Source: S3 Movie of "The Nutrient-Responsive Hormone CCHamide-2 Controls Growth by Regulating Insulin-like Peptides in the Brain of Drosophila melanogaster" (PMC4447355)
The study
The authors investigate the peptide hormone CCHa2 and its receptor in larval growth control, and ask whether peptides applied to the brain act on the insulin-producing cells (IPCs), which lie in bilateral clusters in the anteromedial brain.

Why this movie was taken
It belongs to a set in which brains dissected from late-third-instar larvae are held in PBS, without ring gland and imaginal discs, and given a peptide. Here the brain is wild-type (dilp2-GAL4/UAS-GCaMP6s) and the peptide is ghrelin, a mammalian hormone with no Drosophila homologue, pipetted into the bath to 10^-9 M. GCaMP6s, a calcium sensor that brightens when calcium rises, is expressed in the IPCs. Single panel, spinning-disc confocal, 20x objective, pseudocoloured intensity (apparently dark blue low, through magenta and orange, to white high; no colour key). Acquired at 250 ms per frame; the movie's frame interval, the time of peptide addition and the scale are not given.

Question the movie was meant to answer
Does the calcium signal in the IPCs change over the recording with ghrelin, and if so, when and in which cells?

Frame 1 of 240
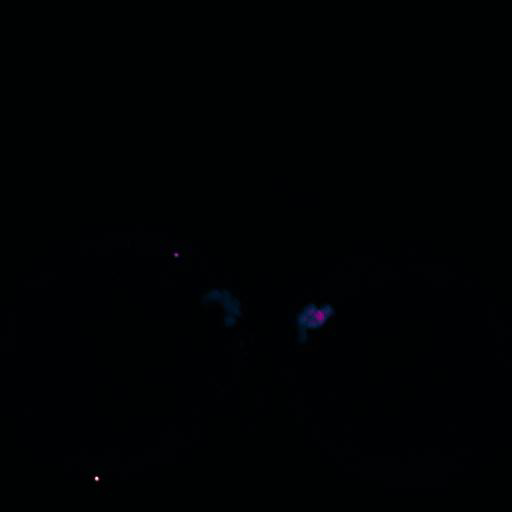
The insulin-producing cells (IPCs) are neurosecretory neurons, about seven per hemisphere in the larva, that act much like a pancreatic islet. In the intact animal their axons release insulin-like peptides such as Dilp2 at the ring gland and aorta, and so drive growth when food is plentiful. A calcium rise normally triggers this release, through voltage-gated entry during firing or through receptor-coupled release from stores. CCHa2 is thought to reach them as a nutrient signal. Ghrelin has no fly homologue, so it tests whether an arbitrary peptide, or the pipetting itself, excites them. With the ring gland removed, the movie can report calcium in the cells but not hormone delivery.

At the start, most IPCs appear to be at low calcium: GCaMP6s is faint and even along one cluster, an arc of blurred somata. The opposite cluster is brighter, with one roughly soma-sized spot well above its neighbours. That cell may already hold more calcium, but more sensor, overlapping somata or better focus would look the same in a single frame. The isolated points away from both clusters are too small to be IPC somata. Because the time of addition is unknown, this is a starting level, not a confirmed pre-ghrelin baseline.

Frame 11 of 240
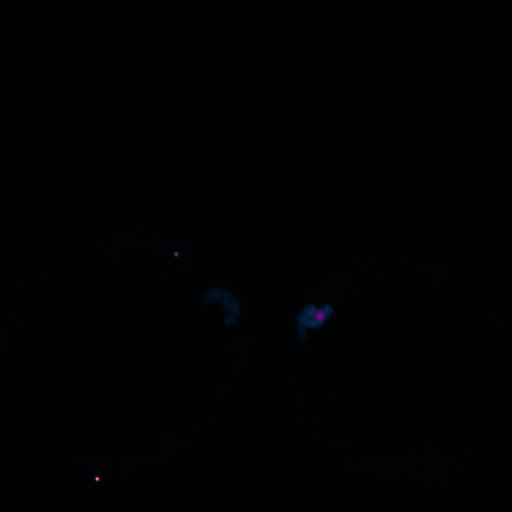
The IPCs show no calcium rise in either hemisphere over these frames. Instead almost every soma loses a little GCaMP6s signal, by roughly a tenth to a seventh, and most of the loss comes in the first few frames. The brightest cell fades about as much as its neighbours but stays well above them, only the outer soma is nearly unchanged, and the opposite arc fades in step while keeping its even look.

A fall shared by both hemispheres need not mean that calcium is being pumped out of the cytosol. The isolated points outside the clusters, which are too small to be IPC somata, dim over the same frames. IPCs in the companion recordings with CCHa2-R mutant tissue or nociceptin also lose signal as imaging begins, so bleaching or settling under the light is the simpler explanation. The persistence of the brightest cell argues against its having been caught in a brief calcium spike. Sustained higher calcium, more sensor or overlapping somata all remain possible. Whether ghrelin is already in the bath is unknown here, so this steadiness is not yet evidence that the cells ignore it.

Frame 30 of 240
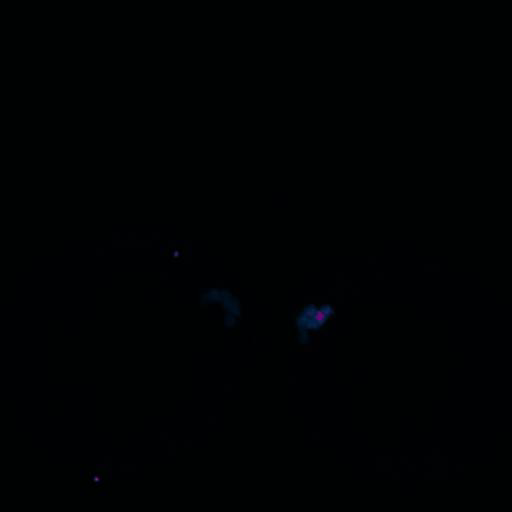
The IPCs still show no calcium rise in either hemisphere. The brightest cell holds its GCaMP6s signal, a weaker patch among its neighbours fades a little more, and the opposite arc stays faint. Neither a synchronous burst across the cluster nor a transient in a single cell can be seen, so there is no sign here of the calcium rise that would normally accompany hormone release.

The isolated non-IPC points keep dimming, more steeply than the IPCs. Bleaching shared equally by everything should have dimmed the brightest cell in proportion, so I would now favour a slight focus drift, which costs small objects more than somata, or faster bleaching of a different, non-GCaMP fluorophore in those points. The brightest cell's steadiness fits a stable difference in resting calcium, sensor level or cell overlap better than a decaying spike. Without the time of addition, this still cannot be read as a response, or lack of one, to ghrelin.

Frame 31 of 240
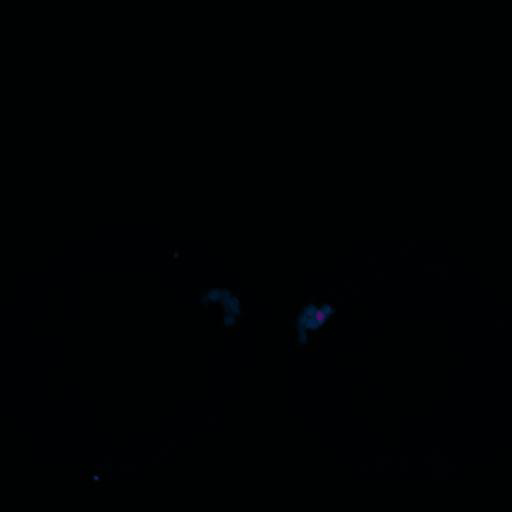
The IPCs show no convincing calcium response at this step, although the picture changes abruptly within one frame. In the fainter cluster, separate somata emerge along the arc, brighter by about a third and better defined, and the far end of the opposite cluster's trailing arm brightens with them. In that cluster the brightest cell and its neighbours dim by up to about a tenth, and the isolated non-IPC points drop sharply.

A calcium rise should brighten IPCs without sharpening their outlines, and it would not explain the simultaneous loss from objects outside the clusters. A small change in focal plane, tilting one hemisphere into focus as the other leaves it, could do both. The companion recordings with CCHa2 and nociceptin, and with the CCHa2-R mutant, are also disturbed at close to this frame number, so this is probably the moment when ghrelin is pipetted into the bath and the unanchored brain is pushed. If so, the preceding frames are a pre-ghrelin baseline. The step itself should not be read as IPC excitation or inhibition unless the cells go on changing.

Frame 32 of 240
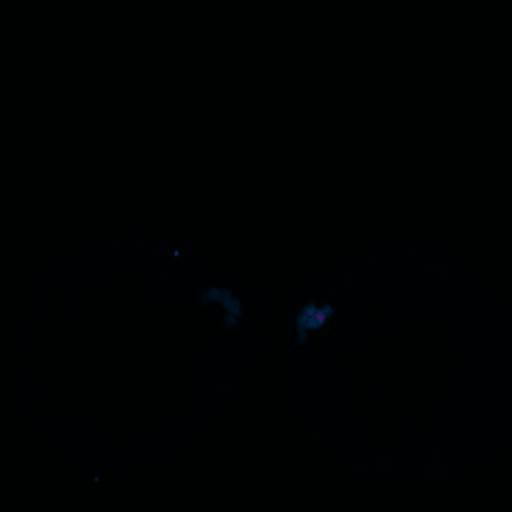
The IPCs still give no convincing calcium response; the brain or focal plane has most likely moved again. The somata that stood out along the fainter arc blur and dim back within one frame, so their brightening was not the start of a sustained rise. In the opposite cluster, the brightest cell loses GCaMP6s signal and its outline smears, the outer soma beside it loses about a quarter, and a weak patch on the other side strengthens slightly.

Outside the clusters, one isolated point brightens as the other almost disappears. IPC calcium should not control either, but a slight tilt or shift of the unanchored tissue could move them in opposite directions through focus. The recovery of one point also means that its sudden loss one frame earlier was not bleaching, although bleaching may still underlie the slow fade before that.

This rocking fits the bath being disturbed by pipetting, though the arrival of ghrelin at the cells themselves cannot be seen. A real calcium fall in the brightest cell remains possible, but would need to persist once the tissue settles.

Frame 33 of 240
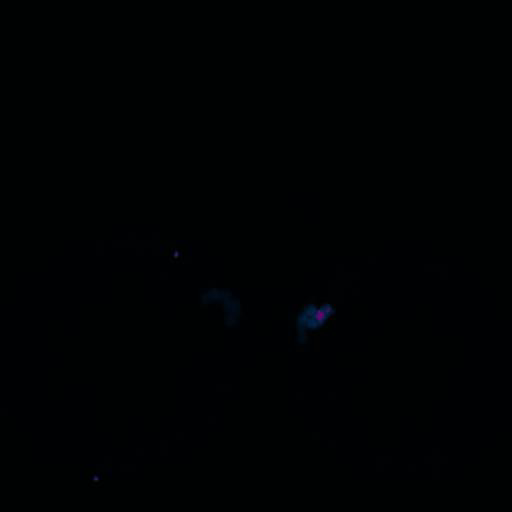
The brightest IPC regains its GCaMP6s signal and compact outline within one frame, so the dimming I noted last time was not the start of a lasting calcium fall. In the same cluster, the outer soma recovers the signal it had just lost and ends slightly above its level before the disturbance, while the weak patch on the other side of the brightest cell is little changed. The opposite arc drops by about a fifth and stays blurred, so the IPCs are not rising together across the hemispheres.

Both isolated non-IPC points brighten at the same step, including the one that had almost vanished. That shared recovery favours tissue or focus movement over IPC excitation, with the brain probably still settling after the pipetting and one hemisphere coming into better focus as the other leaves it.

A small calcium rise in the brightest cell or the outer soma cannot be excluded. It would be more convincing if either cell kept climbing while the points held steady.

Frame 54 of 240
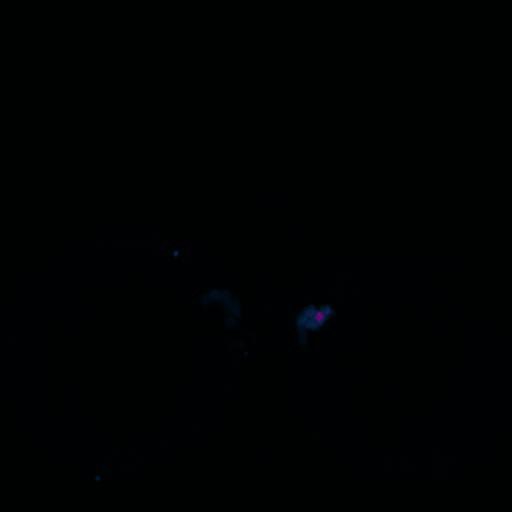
The IPCs stay near their earlier calcium level in both hemispheres, with no burst shared across a cluster and no lasting rise in a single cell. The outer soma fails the test I set last time: its GCaMP6s gain flickers and is gone by the end, so it was probably a focus effect, although a small, brief transient cannot be ruled out. The weak patch on the other side of the brightest cell returns early and then wavers without building. The opposite arc remains faint and does not regain its brightness from before the disturbance.

The brightest cell holds its signal while both isolated non-IPC points, after a brief recovery, fade gradually. This strengthens the case for a stable difference in resting calcium, sensor level or cell overlap, rather than a decaying spike. A faint speck appears beyond one end of the arc only at the end. It is too small for an IPC soma and could be drifting material or a process entering focus.

If ghrelin entered during the disturbance at frames 31 to 33, the IPCs give no prompt response. In the companion recording with CCHa2, both clusters begin to flare within about fifteen frames of the corresponding disturbance.

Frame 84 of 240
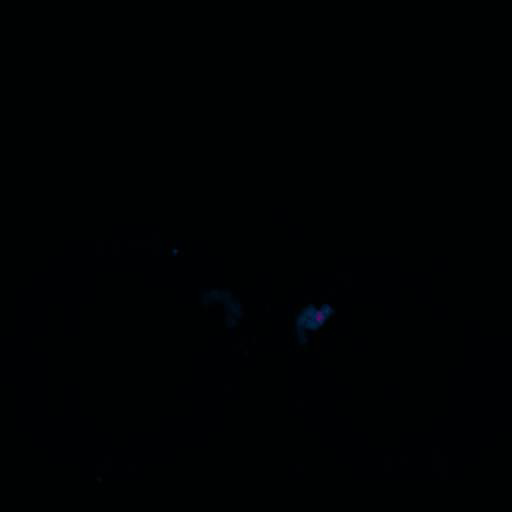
The IPCs remain quiet in both hemispheres: no soma brightens and stays bright, and the somata around the brightest cell and along the opposite arc hold roughly the same low GCaMP6s signal. Nothing suggests the coordinated calcium rise that would be expected to accompany insulin-like peptide release.

The brightest cell now fades gradually, by about a tenth, so its steadiness in my last note was not complete. A slow return toward resting calcium could do this, as pumps clear the cytosol, but this cell has stayed above its neighbours throughout. One isolated non-IPC point fades almost to nothing over the same interval while the other dims less, so uneven focus drift, perhaps with some bleaching, is at least as likely. The speck beyond the arc has nearly faded from view, which suggests an object close to the edge of the focal plane.

If ghrelin was added during the disturbance around frame 31, it has now been in the bath for some fifty frames without exciting the cells visibly.

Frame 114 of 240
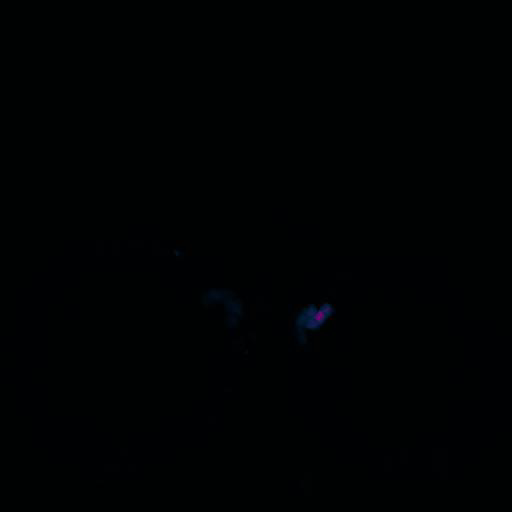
The brighter IPC cluster now shows a small rise in GCaMP6s signal that lasts longer than the earlier flickers. The brightest cell climbs to a peak about two-thirds of the way through, then falls back but stays above where it began. The outer soma beside it rises by roughly a third and keeps the gain, and the soma just below ends a little brighter. The opposite arc stays faint, so any calcium rise is confined to one hemisphere and is far from a coordinated burst.

A modest rise in firing or calcium entry within these neighbouring cells could produce this. Yet both isolated non-IPC points fade over the same frames, and the one still visible shifts slightly relative to the cluster. The tissue may be tilting, bringing these somata into focus as the points leave it. Bleaching cannot explain the gain. The recovery also weakens my earlier suggestion that the brightest cell was slowly settling toward resting calcium.

The rise begins more than fifty frames after the probable pipetting. That is late for a direct response to a peptide already mixed into the bath, although slow penetration into the tissue is possible.

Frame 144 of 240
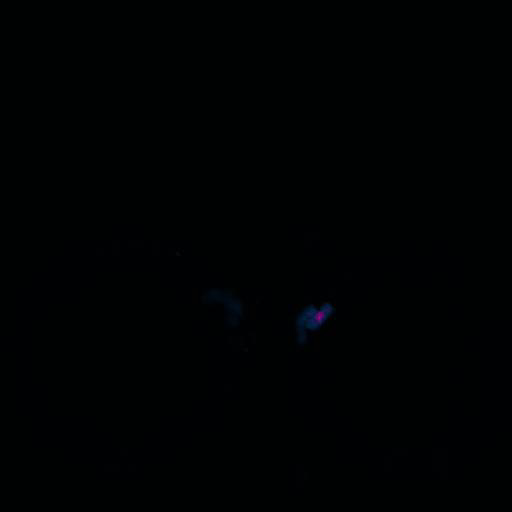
The small rise in the brighter IPC cluster persists but does not build into a strong shared calcium response. The brightest cell dips briefly, recovers, and ends slightly brighter. The outer soma dips and then regains nearly all of its gain, the soma just below loses very little, and the weak patch next to the brightest cell wavers. The far end of the trailing arm, which had been flat until now, begins to brighten from just after the start and gains about a third.

Weak, unsynchronised firing in single cells would fit these separate time courses, since each soma rises or dips on its own schedule. Small focus changes across overlapping somata would also fit, because a slow tilt could bring the trailing arm toward the focal plane. The brightest cell's quick recovery again points to a stable difference in resting calcium, sensor level or overlap.

The opposite arc stays faint, and the one isolated non-IPC point still visible from the start keeps fading, so drift or bleaching continues. Nothing here resembles the strong bilateral rise that CCHa2 produces in its companion recording by the same stage.

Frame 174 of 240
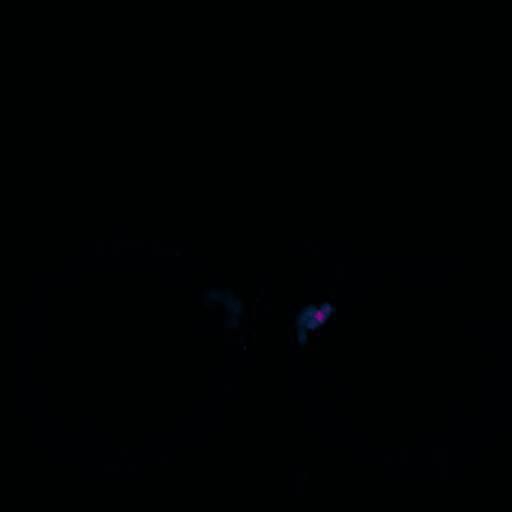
Part of the brighter IPC cluster is slowly gaining GCaMP6s signal, most clearly at the far end of the trailing arm. That end has been brightening steadily, by about another third over this interval, and now stands out as a soma-like spot. The brightest cell rises by almost a tenth and looks rounder, while the outer soma and the soma just below gain only a few per cent. The opposite arc stays faint.

Weak calcium entry, strongest in the far-end cell, is possible. It would be a slow, graded increase rather than a burst, and it is unlike a response in which all IPCs are excited together. The far-end spot gains definition as well as brightness, so a slight tilt through focus may contribute. The isolated point beside the arc, present since the start, fades almost away, while the faint speck beyond the arc's other end has returned and stays visible. These are separate objects, and their opposite changes fit such a tilt better than bleaching alone. A real response would have to last or spread.

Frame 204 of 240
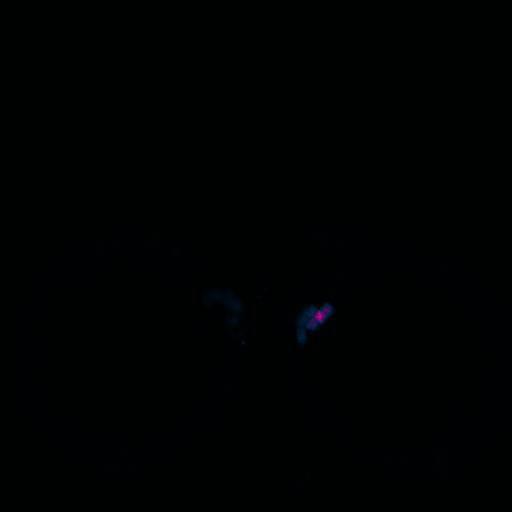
Four IPCs in the brighter cluster now gain GCaMP6s signal together, modestly and gradually. The outer soma brightens and its signal merges with that of the brightest cell, each up by about 15 per cent. The soma just below gains slightly less, and the far-end soma of the trailing arm continues its climb with the largest proportional gain. The weak patch and the shoulder between them hardly change. This partly meets my test that a real response should last or spread, so a calcium rise from increased firing or calcium entry is more plausible than before. It remains weak and local, and the opposite arc stays faint, with no bilateral burst.

Focus remains a strong alternative. The speck beyond the arc wavers without steadily fading and drifts slowly toward the arc while the brighter cluster stays in place. The two parts of the field are therefore moving differently, or the speck is loose material. A tilt that brings these somata into focus would, however, have to favour both ends of the cluster while leaving its middle unchanged, which is less natural than different cells gaining calcium by different amounts.

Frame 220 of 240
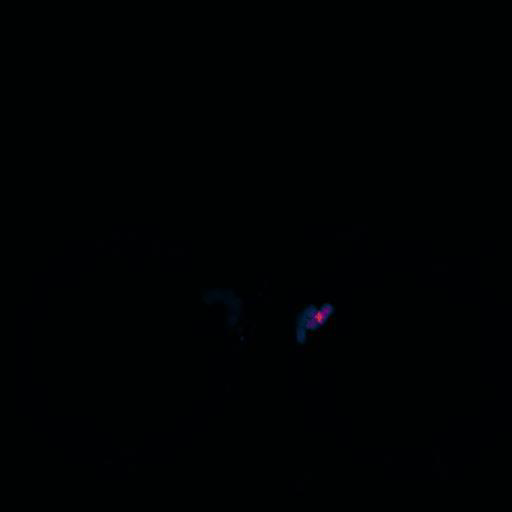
The brightest IPC now reaches the highest GCaMP6s level I have noted for it. It rises, dips about halfway through, and then makes a clear gain over the last few frames, ending about a quarter above where it began. The outer soma gains about a tenth, the far-end soma of the trailing arm somewhat more, and the soma just below a little less. The weak patch and the shoulder of the cluster begin to brighten at the end. The rise from my last note has therefore lasted and grown, which makes a real local calcium increase more plausible, probably through more frequent firing, calcium entry or release from stores. The opposite arc stays faint, so the IPCs are not responding together.

Focus still competes as an explanation, because the somata also become better outlined and the speck beyond the arc keeps drifting toward it. The speck flickers without brightening overall, so it does not follow the cells. The gain comes nearly two hundred frames after the probable pipetting, when spontaneous activity, slow deterioration of the tissue and a delayed peptide effect cannot be separated.

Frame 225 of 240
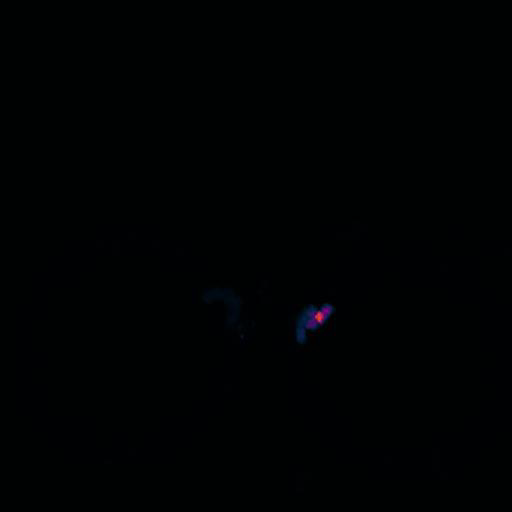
The brightest IPC makes its steepest gain so far. Its GCaMP6s signal jumps by about a fifth within three frames, far beyond the usual flicker, then holds on a plateau with the signal filling more of the soma. Every other soma in the cluster steps up a little in the same few frames: the outer and far-end somata, the soma just below, the weak patch and the shoulder. The opposite arc shows no comparable change.

A near-simultaneous step across one cluster, largest in the cell that was already brightest, fits a shared input or a common rise in firing or calcium entry. Such subgroups are known in adult flies, where calcium in some IPCs but not others is synchronised [PMC11893105]. If calcium is rising, activity that outpaces clearance could sustain the plateau, and slow GCaMP6s would blur separate spikes into it. A small focus step would also lift all these somata together, and their outlines sharpen slightly here, but the speck beyond the arc only flickers. The cause remains open.

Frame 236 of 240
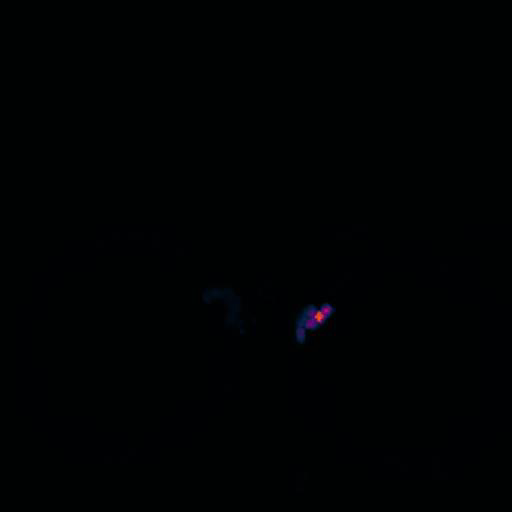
The rise in the brighter IPC cluster continues and now clearly includes nearly every visible soma. The brightest cell holds its plateau and then climbs again by about a tenth. The outer soma gains more, mostly late in the interval, and stands out as a round cell. The soma just below, the far-end soma, the weak patch on the opposite side and the shoulder each gain by roughly a tenth. The far-end soma has been climbing for many frames, so it is a continuing participant. The opposite arc stays faint.

This meets my test of lasting and spreading, so more frequent firing or calcium entry across several neighbours is plausible. The gains come as a ramp with steps, unlike the repeated flares that CCHa2 evokes in both clusters in its companion recording. The gain at the far end together with the others counts against a simple tilt along the cluster. However, the somata also become better separated, which calcium alone need not cause, and the whole cluster may be settling into focus. So late and one-sided a rise is weak evidence for an effect of the peptide.

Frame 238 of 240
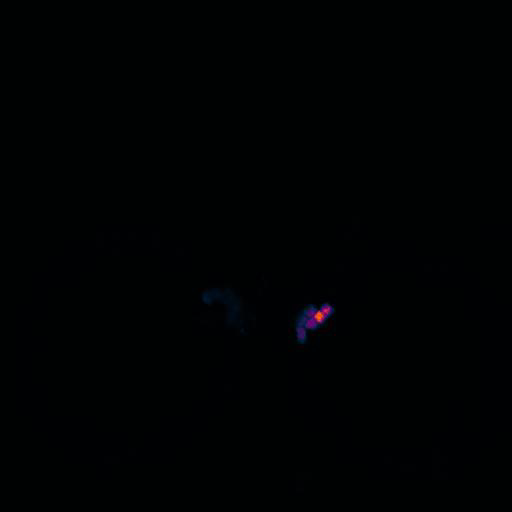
The GCaMP6s rise in the brighter IPC cluster accelerates. Within two frames the far-end soma gains about a fifth, the outer soma nearly as much and the brightest cell more than a tenth, while the soma just below, the weak patch and the shoulder also brighten. The rise is therefore general within this cluster but uneven between cells, as expected if neighbouring neurons raise their firing or calcium entry by different amounts, with slow GCaMP6s summing the activity.

The opposite arc changes for the first time in many frames. One end brightens clearly at the last step and is better defined, by more than its usual flicker, while most of the arc gains much less. Calcium could be rising there too. But when the tissue was disturbed at frame 31 the arc also brightened and sharpened for a moment, and here again the outlines sharpen, so a small focus step is at least as likely. The two hemispheres gaining together at one step makes it probable that focus adds to this last gain, even if calcium drives the longer ramp.

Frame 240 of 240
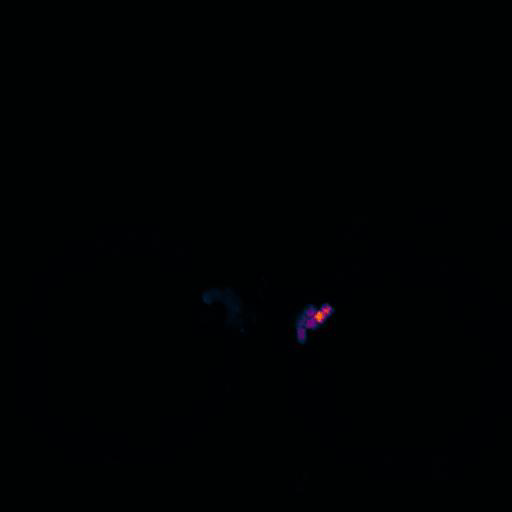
The brighter IPC cluster ends the movie at its highest GCaMP6s level. The brightest cell, the outer soma and the weak patch jump again at the first step and then level off or slip slightly, while the far-end soma wavers and ends higher. No sustained decay is visible. If calcium is behind this, firing or calcium entry in these neighbours is still outpacing clearance.

The end of the opposite arc that brightened at frame 238 keeps its gain, so it was more than a one-frame flicker. The whole arc only returns to about its level before the disturbance, and its somata are sharper, so refocusing remains the likelier cause there and may add to the last gain in the bright cluster.

Overall, the IPCs show a late, mainly one-sided rise: the brightest cell and the outer soma end about two and a half times as bright on the display as before frame 31, though this scale is not linear in fluorescence. There is no prompt, strong response of both clusters such as the companion CCHa2 recording shows. The movie gives no clear evidence that ghrelin excites the IPCs, but it cannot exclude a delayed weak effect, spontaneous activity or mechanical disturbance.

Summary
The IPCs are brain neurosecretory neurons. In the intact larva, calcium entry during firing, or calcium release from stores, triggers secretion of insulin-like peptides that drive growth. Here GCaMP6s reports calcium in their somata, but not secretion.

Before frame 31 both clusters fade slightly, as IPCs do at the start of two of the three companion movies. At frames 31–33 the tissue rocks through focus. The companion recordings are disturbed at nearly the same frame number, so this is probably when the peptide is pipetted in. No prompt rise follows, and the brightest cell dims slightly to about frame 84. The brighter cluster then climbs slowly: the outer soma from about 95, the far-end soma of the trailing arm from about 119 and the brightest cell from about 125. The rise steepens after 190, steps up at 220–223 and again at 236–239, and by then includes nearly every visible soma of that cluster. The opposite arc stays faint until 238, when one end brightens and sharpens, probably through focus.

Compared with frames 21–29, the brightest and outer cells end about 2.5 times as bright on the display and the far-end cell about 3.4 times. Pseudocolour is not linear in fluorescence, so these are not calcium ratios. Firing, calcium entry, store release or slower clearance could cause the rise, and sharper outlines show that focus may contribute. Real times cannot be given without the frame interval.

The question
The IPC signal does change: it rises late and gradually in one cluster, from roughly frames 95–125, mostly after 190. The opposite cluster falls and only returns to about its starting brightness in the last three frames.

The rise is unlikely to be a direct ghrelin response, though this is not proven. In the companion movie with CCHa2, both clusters begin to flare within about fifteen frames of the disturbance and end nearly five times brighter on the display, with many cells saturated. With ghrelin, one whole cluster ends about 1.8 times brighter and the other about 0.9 times. With nociceptin, both clusters only fade. The CCHa2-R mutant given CCHa2 shows no strong rise, but one of its clusters also creeps up late, so small late drifts occur without CCHa2 signalling. No vehicle-only recording is available, each condition is one brain, and the addition time is inferred, so a weak, delayed effect remains possible.

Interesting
1. *The rise is mainly one-sided, with cells joining at different times.* Local input or electrical coupling could do this, but so could tilt or uneven peptide access. In adult flies, calcium is synchronised between some IPCs but not others [PMC11893105]. Confidence is moderate for the asymmetry and low for coupling. Volumetric imaging with a calcium-insensitive red marker, and pinning the brain against micromovement as in other larval work [PMC5055474], would test focus. Gap-junction blockers or innexin knockdown would test coupling.

2. *The IPC brightest at the start is also brightest at the end.* It may be more excitable or rest at higher calcium, or simply carry more sensor. I am fairly sure of the pattern, not the cause. Ratiometric imaging and patch recording of identified cells could separate these.

3. *The late gain ramps without sustained decay.* Activity is possible, but so is failing calcium clearance as isolated tissue runs down, since standard PBS lacks glucose. It also contains no added calcium, so release from stores may matter; other larval IPC imaging used haemolymph-like saline with 0.5 mM calcium [PMC5055474]. This is speculative. Longer recordings with vehicle alone, in PBS and in such saline with glucose, with and without tetrodotoxin, would test it.

